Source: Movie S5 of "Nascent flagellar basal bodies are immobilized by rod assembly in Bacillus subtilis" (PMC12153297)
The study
The authors follow basal bodies, the membrane-embedded base of the flagellum, in living B. subtilis by time-lapse fluorescence and single-particle tracking, to ask how flagella come to be positioned on the cell.

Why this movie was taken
It belongs to an induction experiment. The fla/che operon, which encodes basal body parts, is under an IPTG-inducible promoter, so basal bodies seen after IPTG are newly made. Native fliM is deleted and FliM-GFP is expressed separately from its own promoter; the strain is probably DK31, otherwise wild type, but the caption does not name it. Cells were filmed about 15 min after IPTG, on an agarose pad containing IPTG. Single grey channel, TIRF, showing the plane nearest the coverslip: white is FliM-GFP, a C-ring protein whose spots mark basal bodies. No membrane stain is shown. One frame every 250 ms for 1 min. Scale bar 2 µm. White arrows were added by the authors; the available text does not explain each one.

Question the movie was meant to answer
How do the positions of individual FliM-GFP spots behave over one minute at this time after induction?

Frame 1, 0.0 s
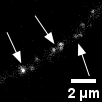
These Bacillus subtilis cells have begun building flagellar basal bodies, and FliM-GFP has already gathered into discrete spots about 15 min after IPTG switched on fla/che. A basal body starts as a ring of FliF in the membrane. FliG joins it on the cytoplasmic face, and FliM then docks to form the C-ring, the rotor and switch; in other bacteria this ring holds about 34 FliM copies. Export through the base then builds a rod, which must cross the thick peptidoglycan before the hook and filament can form.

FliM-GFP is made independently of the induced operon, so it is a ready pool waiting for new scaffolds. The faint haze along the diagonal row of rod-shaped cell or cells is probably that unassembled pool, while roughly eight or nine foci mark FliM concentrated on bases. Their brightness differs widely, with the strongest at the left arrow, which could reflect partial C-rings, unresolved neighbours, or distance from the coverslip in TIRF.

The experiment asks whether these young structures wander in the membrane or hold their place. A base without a wall-crossing rod could diffuse, whereas one threaded through peptidoglycan should be anchored. One frame cannot distinguish these, and the unstained cell boundaries leave spots unassigned to individual cells.

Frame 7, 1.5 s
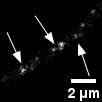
The newly made basal bodies mostly hold their places over this first 1.5 s. The strong FliM-GFP focus at the left arrow, the cluster near the middle arrow and the two upper foci each stay within roughly 0.1 µm of where they began. A complex diffusing at about 0.01 µm²/s would typically move some 0.25 µm in this time, so these bases are either slower than that or confined. Slow diffusion would still fit, so this does not yet show that a rod has anchored them in the peptidoglycan.

The weak pair near the right arrow is less certain: its two signals, about 0.4 µm apart, blur together and separate again, which could be small movements or too few photons to place them. The left focus dims somewhat, probably from bleaching or noise rather than C-ring disassembly. Most of the haze changes its grain in every frame, as expected if unassembled FliM-GFP diffuses too fast to resolve. One weak spot between the left and middle groups persists, so it is probably a faint, slow base.

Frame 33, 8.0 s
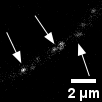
One basal body near the right arrow begins to shift, while the other bases hold their places. The nearer of that pair slides about 0.1 µm between roughly 2 and 4.5 s, brightening as it does, and by 8 s lies only about 0.3 µm from its partner, so their FliM-GFP signals merge. A base still free in the membrane could do this, and a change in its distance from the coverslip could alter its brightness in TIRF, but the step is small and the overlap makes it uncertain.

The foci at the left and middle arrows, and the two upper ones, remain within about 0.1 µm of their earlier positions, whereas a complex diffusing at 0.01 µm²/s would typically have moved about 0.5 µm in 6.5 s. They are therefore much slower than that, or confined. Rods lodged in the peptidoglycan would explain this, but a tether or a membrane corral would too.

The brighter mass beside the middle arrow repeatedly resolves into two lobes roughly 0.3 µm apart, so it is probably two neighbouring bases rather than one unusually FliM-rich C-ring. The left focus loses its faint side lobe by about 4 s and stays compact, perhaps because a weaker neighbour bleached or moved.

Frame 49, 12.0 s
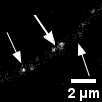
Two behaviours are now easier to tell apart among the new basal bodies: most stay put, while at least one near the right arrow probably moves. Its FliM-GFP signal is a single blurred patch until about 9.2 s. It then weakens, and by 11.2 s it has resolved into two faint spots roughly 0.5 µm apart along the cell. By 12 s only the one farther from the middle cluster is clear. A base diffusing in the membrane could do this if its rod has not yet lodged in the peptidoglycan. The dimness still allows a simpler reading, with two fixed bases flickering near the detection limit.

The left focus and the middle group remain within about 0.1 µm of where they were, and the two-lobed mass separates most cleanly at 10.8 s, strengthening the case for two neighbouring bases. That the lobes neither drift apart nor fuse suggests each is held locally. Their changing relative brightness looks like photon noise, not FliM exchange.

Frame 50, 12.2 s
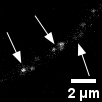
No basal body visibly relocates in this quarter second. The left focus, its dimmer neighbour and the middle group stay where they were, and the two lobes of the middle mass still sit side by side. The only shift near the middle is the authors' arrow, not a FliM-GFP spot.

Near the right arrow, weak signal returns on the side closer to the middle cluster, roughly 0.5 µm from the spot that had remained clear. A single base covering that distance in one frame would need a diffusion coefficient of about 0.25 µm²/s, which is probably too fast for a large membrane-embedded ring complex. A second base that dropped below detection at 12.0 s is more likely. Its return at the site it had reached by about 11 s, farther from its partner than before, supports a real displacement of that base over the preceding seconds, even though the one-frame disappearance was only weak signal.

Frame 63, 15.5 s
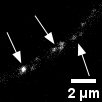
One FliM-GFP particle beside the left focus now moves while the stronger base next to it holds. A weak side lobe appears at 12.8 s, is clearest at 13.2 s about 0.3 µm away, and by 14.0 to 14.5 s has blended into a broad, brighter patch. By 15.5 s the patch is a single round focus, because the particle has drifted 0.1 to 0.15 µm and now lies only about 0.2 µm from the fixed base, too close to resolve. That implies roughly 0.001 to 0.002 µm²/s, plausible for a membrane complex whose rod has not lodged in the wall. Total signal here rises by more than half while the neighbouring base keeps its brightness, so focus is not the cause; the particle may be sliding under the cell toward the coverslip, though it could instead be gaining FliM.

Near the right arrow, the nearer base brightens and edges away until the two are about 0.6 µm apart, compared with 0.4 µm at the start. Its partner has scarcely moved, so this is one mobile base beside a nearly fixed one. The middle group holds its place.

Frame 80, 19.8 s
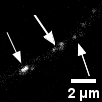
The mobile FliM-GFP particle that seemed to merge with the left basal body is now separating from it. The merged focus is round at 15.5 s, begins to stretch along the cell by 17.5 s, and by 19.8 s is a two-lobed streak with one end near the old position and the other roughly 0.3 µm toward the middle group. The fixed base stays put and keeps its brightness, while the particle travels about 0.15 µm in 4 s and becomes at least as bright as its neighbour. This again implies roughly 0.001 to 0.002 µm²/s. That fits a base wandering in the membrane, probably without a rod lodged in the peptidoglycan, passing a slower neighbour rather than joining it. Two close, fixed bases changing in brightness would not make the second peak shift steadily.

The dim base just beyond the streak stays put, so cell or stage drift cannot explain the change. The middle group keeps its spacing. The pair near the right arrow now stays 0.6 µm apart, so the base there that moved earlier has paused or stopped.

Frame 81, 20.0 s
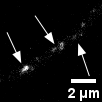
No basal body clearly relocates in this quarter second. At the left arrow, the FliM-GFP streak is still stretched along the cell, now brightest at the end nearer the middle group. Its persistence in a second frame makes a one-frame noise artefact less likely and fits two bases still partly overlapping. A base diffusing at about 0.01 µm²/s would typically move only 0.1 µm in this time, so the lack of an obvious step does not argue against a mobile one.

In the middle group, the two-lobed mass briefly looks like a loop roughly 0.5 µm long. This is not a C-ring, which is only about 45 nm across in other bacteria and too small to resolve here. Two neighbouring bases with few detected photons explain it better. The nearer base of the pair at the right arrow dims but keeps its position, again resembling flicker rather than FliM loss.

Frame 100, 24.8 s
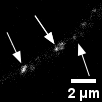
One basal body in the middle group now moves, while its neighbours stay put. The smaller FliM-GFP focus nearest the middle arrow shifts about 0.2 µm along the cell toward the two-lobed mass. It does so in small steps of mostly the same direction, and its separation from the mass narrows from about 0.6 to 0.4 µm. The mass and the dim base beyond the left focus hold position, so stage drift cannot explain it. This displacement in 4.8 s implies only a few thousandths of a µm²/s or less, plausible for a membrane-embedded base whose rod has not crossed the peptidoglycan. Directed transport is less likely: the MreB-linked wall synthesis machinery moves around the cell, not along it, and a short random walk can look directional.

At the left arrow, the signal stays elongated throughout. The mobile particle remains about 0.25 µm from the fixed base and only edges back by some 0.1 µm while dimming. A separation kept up for several seconds, with the fixed base unchanged, favours two distinct bases, one of them mobile, over one focus with fluctuating brightness.

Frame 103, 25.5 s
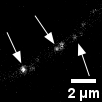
The basal bodies essentially hold their places over this 0.75 s. In the middle group, the smaller FliM-GFP focus stays within about 0.05 µm, still roughly 0.4 to 0.5 µm from the two-lobed mass, so its earlier approach does not visibly continue. A base diffusing at a few thousandths of a µm²/s would typically move only about 0.1 µm in this time, so the pause cannot show whether a rod has lodged in the peptidoglycan.

At the left arrow, the elongated signal becomes round and compact by 25.5 s, while its peak hardly shifts. The mobile neighbour has probably slipped back to about 0.2 µm from the fixed base, too close to resolve, and is dimmer than at 20 s. The fixed base keeps its place.

The weak signal between the left and middle groups recurs near one place in all four frames, as expected for a slow base with few FliM copies or lying farther from the coverslip.

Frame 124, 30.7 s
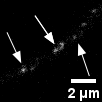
The mobile basal body in the middle group now reverses, but does not retrace its path. Its FliM-GFP focus, which had crept toward the two-lobed mass by 24.8 s, shifts about 0.15 µm back along the cell and slightly across it, most of it by 30.0 s, and the gap to the mass widens to just under 0.6 µm. It ends about 0.15 µm from where it sat for the first 20 s, displaced mainly across the cell. The mass and the dim base beyond the left focus hold position, so the cell has not drifted. Out-and-back motion at roughly 0.001 µm²/s fits a slow random walk better than directed transport. Its rod has probably not lodged in the peptidoglycan, although a flexible tether could also allow this.

The left fixed base keeps its place while its mobile neighbour loses about half its signal, so the group dims by 30.7 s. That neighbour may be sliding up the side of the cell, away from the coverslip, but bleaching is not excluded. The weak base between the left and middle groups keeps its site. The pair near the right arrow still flickers without clear displacement.

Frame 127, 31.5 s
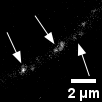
The basal bodies hold their places over this 0.75 s, and their brightness changes more than their positions. The left focus regains its FliM-GFP signal by 31.5 s with its peak almost unmoved, so its low point at 30.7 s was partly photon noise. A faint lobe recurs about 0.25 to 0.3 µm to its side, more across the cell than along it. This is probably the mobile neighbour, still weak but present, and too dim here to follow frame by frame.

In the middle group, the smaller focus stays within about 0.05 µm, so its retreat from the two-lobed mass does not visibly continue. A pause this short fits either slow diffusion or confinement, and does not show that a rod has lodged in the peptidoglycan. Near the right arrow, the two bases trade brightness while remaining about 0.6 µm apart, as they have since about 15 s, again favouring two flickering bases over one that jumps.

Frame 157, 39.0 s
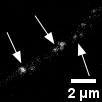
The mobile basal body beside the left one shifts to its other flank, while the other bases hold their places for another 7.5 s. Its weak FliM-GFP lobe closes on the fixed base by about 33 s, and by 38 to 39 s lies about 0.2 µm away on the side facing away from the middle group, having moved some 0.25 µm, mostly along the cell. The combined focus therefore looks compact, although it still holds two bases. This implies roughly 0.002 µm²/s, again plausible for a base without a rod in the peptidoglycan.

In the middle group, the smaller focus stays within about 0.1 µm throughout. Free diffusion at 0.001 to 0.002 µm²/s would typically carry it about 0.2 µm in this time, so it is paused or loosely confined for now, at a site still displaced from its original one. One short track cannot tell these apart.

The weak base between the left and middle groups persists at its site. Both right-arrow bases are clear again at 39.0 s, still roughly 0.6 µm apart, after the farther one had faded.

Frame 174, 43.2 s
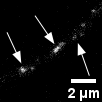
One basal body in the middle group has just moved, after several seconds in which the group mainly flickered. Through 42.5 s the two-lobed mass and the smaller FliM-GFP focus remain distinct. By 43.2 s the mass has lost its lower lobe, while the smaller focus is brighter and stretched toward it. That lobe's base, which had kept its place from the start, has shifted roughly 0.2 µm to lie beside its neighbour; in 0.75 s this implies about 0.01 µm²/s. This is faster than my earlier estimates here, but possible for a membrane-embedded base without a rod in the peptidoglycan. Its site is left nearly empty as the new one fills, which fits movement better than flicker between fixed bases.

The mass's other base, the left focus, its dim neighbour, the right-arrow pair and the two upper foci keep their places, so stage drift is not responsible. A loosely held base can therefore sit within about 0.3 µm of a stationary one.

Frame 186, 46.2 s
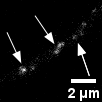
The rearrangement of the middle group persists. The basal body that left the two-lobed mass does not return to its old site; it stays between the smaller FliM-GFP focus and the stationary base, so the three form a chain. From about 45.5 s it moves some 0.1 µm toward the stationary base, and together they make a new two-lobed mass. Over the same 3 s the smaller focus shifts about 0.12 µm mainly across the cell, toward the side away from the middle arrow, and its gap to the moving base widens from about 0.3 to 0.45 µm. Such small, independent shifts fit a slow random walk at around 0.001 µm²/s in the membrane, as expected for bases not held firmly by rods in the peptidoglycan. Fixed, overlapping bases that only change in brightness cannot explain it, because the old sites are now nearly empty.

The stationary base of this group, the left base, its dim neighbour and the pair near the right arrow keep their places within about 0.1 µm, so two neighbours moved without the cell moving.

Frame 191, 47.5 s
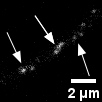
The basal bodies hold their places over this 1.25 s, and the middle group keeps its new chain-like arrangement. Its smaller FliM-GFP focus, the recently moved base and the stationary base lie almost in line, about 0.45 and 0.3 µm apart, and each stays within about 0.1 µm. At 47.5 s signal fills the gap beside the smaller focus, although no base has moved there. With spacings this close to the resolution limit, the same positions can look like a chain in one frame and like a focus beside a mass in another, so a single frame's shape is poor evidence of movement. The pause is too short to say whether rods in the peptidoglycan now hold these bases.

The left base dims by 47.5 s with its peak almost unmoved, while weak signal appears between it and its neighbour. In a single frame this could be unassembled FliM-GFP or noise, and does not show a base crossing or C-ring subunits being exchanged. The pair near the right arrow is still about 0.6 µm apart, again supporting two separate, slow or confined bases.

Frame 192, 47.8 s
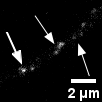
No basal body visibly relocates in this quarter second; the only clear shift near the left base is the authors' arrow. The middle group loses the FliM-GFP signal that had bridged it at 47.5 s and again shows a smaller focus about 0.6 to 0.7 µm from the brighter mass, with both ends almost unmoved. Such a fast reversal supports fluctuating signal from nearly fixed bases over a base travelling between them.

The left base brightens again in place, so its dimming at 47.5 s was not lasting FliM loss. The weak signal between it and its neighbour has largely gone, as expected for noise or fast, unassembled FliM-GFP rather than a base crossing the gap. Both bases near the right arrow dim but remain about 0.6 µm apart. One frame interval is too short to tell rod anchoring in the peptidoglycan from slow, confined diffusion.

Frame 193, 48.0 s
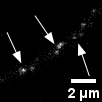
No basal body visibly relocates in this quarter second. The left base keeps its bright FliM-GFP peak within about 0.05 µm, although the authors' arrow beside it moves, and its neighbour dims and spreads without a clear shift. In the middle group, the smaller focus also dims but stays about 0.6 µm from the two-lobed mass, and the signal bridging them at 47.5 s has not returned. Near the right arrow, the two bases remain about 0.6 µm apart.

These changes look like photon noise acting on nearly fixed bases, since C-rings are unlikely to lose and regain much FliM this quickly. A weak flank about 0.25 µm from the left base, on the side away from its neighbour, appears in both frames but changes shape; it could be a faint nearby base or unassembled FliM-GFP. The interval is too short to distinguish rod anchoring in the peptidoglycan from slow, confined diffusion.

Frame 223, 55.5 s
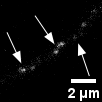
The basal bodies mostly hold their places for another 7.5 s. The left base, its dim neighbour and the smaller focus in the middle group each end within about 0.1 µm of where they began. Free diffusion at 0.001 µm²/s would typically give about 0.17 µm, so these bases are paused, slower or confined, whether by rods in the peptidoglycan or some other restraint.

In the middle group, the mass changes again. Through 53.0 s it alternates between compact and chain-like, but at 54.2 and 55.5 s its FliM-GFP peak is the stationary base, about 0.8 µm from the smaller focus, while the base that moved earlier is weak. That base has dimmed to little more than half and probably edged a further 0.1 µm across the cell, to lie beside the stationary one; it may be turning up the side of the cell, away from the coverslip, or bleaching.

The flank beside the left base recurs but is fainter than before 46 s, probably the mobile neighbour near the limit of detection. The right-arrow pair almost vanishes at 50.5 s, then returns at the same sites, as expected for fluctuating detection, not disassembly.

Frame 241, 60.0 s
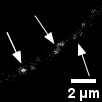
The basal bodies finish the minute much as they were at 55.5 s. The left base, its dim neighbour, the smaller middle focus and the right-arrow pair all stay within about 0.1 µm, with the pair still roughly 0.6 µm apart. The stationary middle base keeps its place about 0.8 µm from the smaller focus, and the base that moved earlier remains weakly visible close beside it rather than at its original site.

The left FliM-GFP focus becomes compact as its flank fades; the mobile neighbour that was brightest near 20 s is now close to undetectable, so it may have left the illuminated layer or bleached. The faint base between the left and middle groups keeps its site to the end.

Over a minute, free diffusion at 0.001 µm²/s would typically carry a base about 0.5 µm. Several of these newly made bases stayed within a few hundredths of a µm and are clearly restrained, while four others moved 0.2 to 0.4 µm, two of them beside stationary ones. The base at the right arrow moved only in the first 15 s and then stopped. Rods lodged in peptidoglycan could hold the stationary ones, but FliM-GFP alone cannot show whether rods exist.

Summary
These *B. subtilis* cells are building flagellar basal bodies about 15 min after fla/che induction. FliM-GFP, made separately, docks onto bases as the C-ring, so foci report assembled bases, and the haze is probably unassembled FliM. A base without a rod could diffuse; one whose rod crosses the peptidoglycan should be held.

From 0 to 60 s, about ten foci are visible and two behaviours coexist. The left base, its dim neighbour, the faint base beyond it, the upper lobe of the middle group, the far base at the right arrow and the two upper bases all hold their sites to within about 0.1 µm, the clearest of them to a few hundredths.

Four bases move. The nearer right-arrow base wanders over about 0.3 µm for 15 s, then stops about 0.6 µm from its partner and stays for 45 s. A particle beside the left base drifts past it along the cell, brightest near 20 s, returns, reaches the other flank by 39 s and fades after 46 s. In the middle group, the smaller focus creeps along the cell at 21 to 25 s, partly reverses, and steps across it at 43 to 46 s, ending about 0.25 µm away. The mass's lower lobe holds until 42.5 s, shifts 0.2 µm within a second, and does not return.

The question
Largely answered for this field: about 15 min after induction, mobile and stationary bases lie side by side, often within 0.3 µm. Stage drift and focus cannot explain this, because neighbours stay put. Nor can flicker of fixed, overlapping bases, because the old sites empty as new ones fill. Free diffusion at 0.001 µm²/s would typically carry a base 0.5 µm in a minute, so the stationary ones are restrained. The mobile ones move at roughly 0.001 to 0.002 µm²/s, with one step near 0.01, and spend long pauses within small areas. In the companion wild-type movie, nearly all spots stay within a few hundredths of a µm for a minute, so mobility looks commoner here, but one field of each is too few for a rate. This movie alone cannot show whether mobility changes with time after induction, or whether rods in the peptidoglycan hold the stationary bases.

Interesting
1. The right-arrow base moves and then stops for good within the movie. A rod finding its way into the wall would explain the arrest, but capture by another structure or chance confinement would too. I am fairly sure of the arrest, unsure of the cause. Test: track FliM-GFP in rod-deficient mutants, where arrest should become rare if rods are the anchor, and score hooks on stopped bases.

2. The two mobile middle bases end displaced across the cell in opposite directions, by 0.25 to 0.3 µm. Slow diffusion is the simplest reading. Coupling to wall synthesis is less likely: MreB filaments in *B. subtilis* average about 37 nm/s around the cell [PMC7468405], whereas one base covered 0.2 µm in about 1 s and the other first moved along the cell. Confidence is moderate. Test: repeat with and without inhibiting MreB or wall synthesis, using a membrane stain to define the axis.

3. The mobile particle at the left changes brightness several-fold while the fixed base beside it does not. It may slide around the cell, into and out of the TIRF layer, or gain and lose FliM. In *E. coli* motors FliM does exchange with a free pool, but only a fraction of it [PMC4161238], so movement in depth seems likelier. Confidence is low. Test: two-angle TIRF or 3D tracking, with a second label on FliF to separate depth from C-ring content.

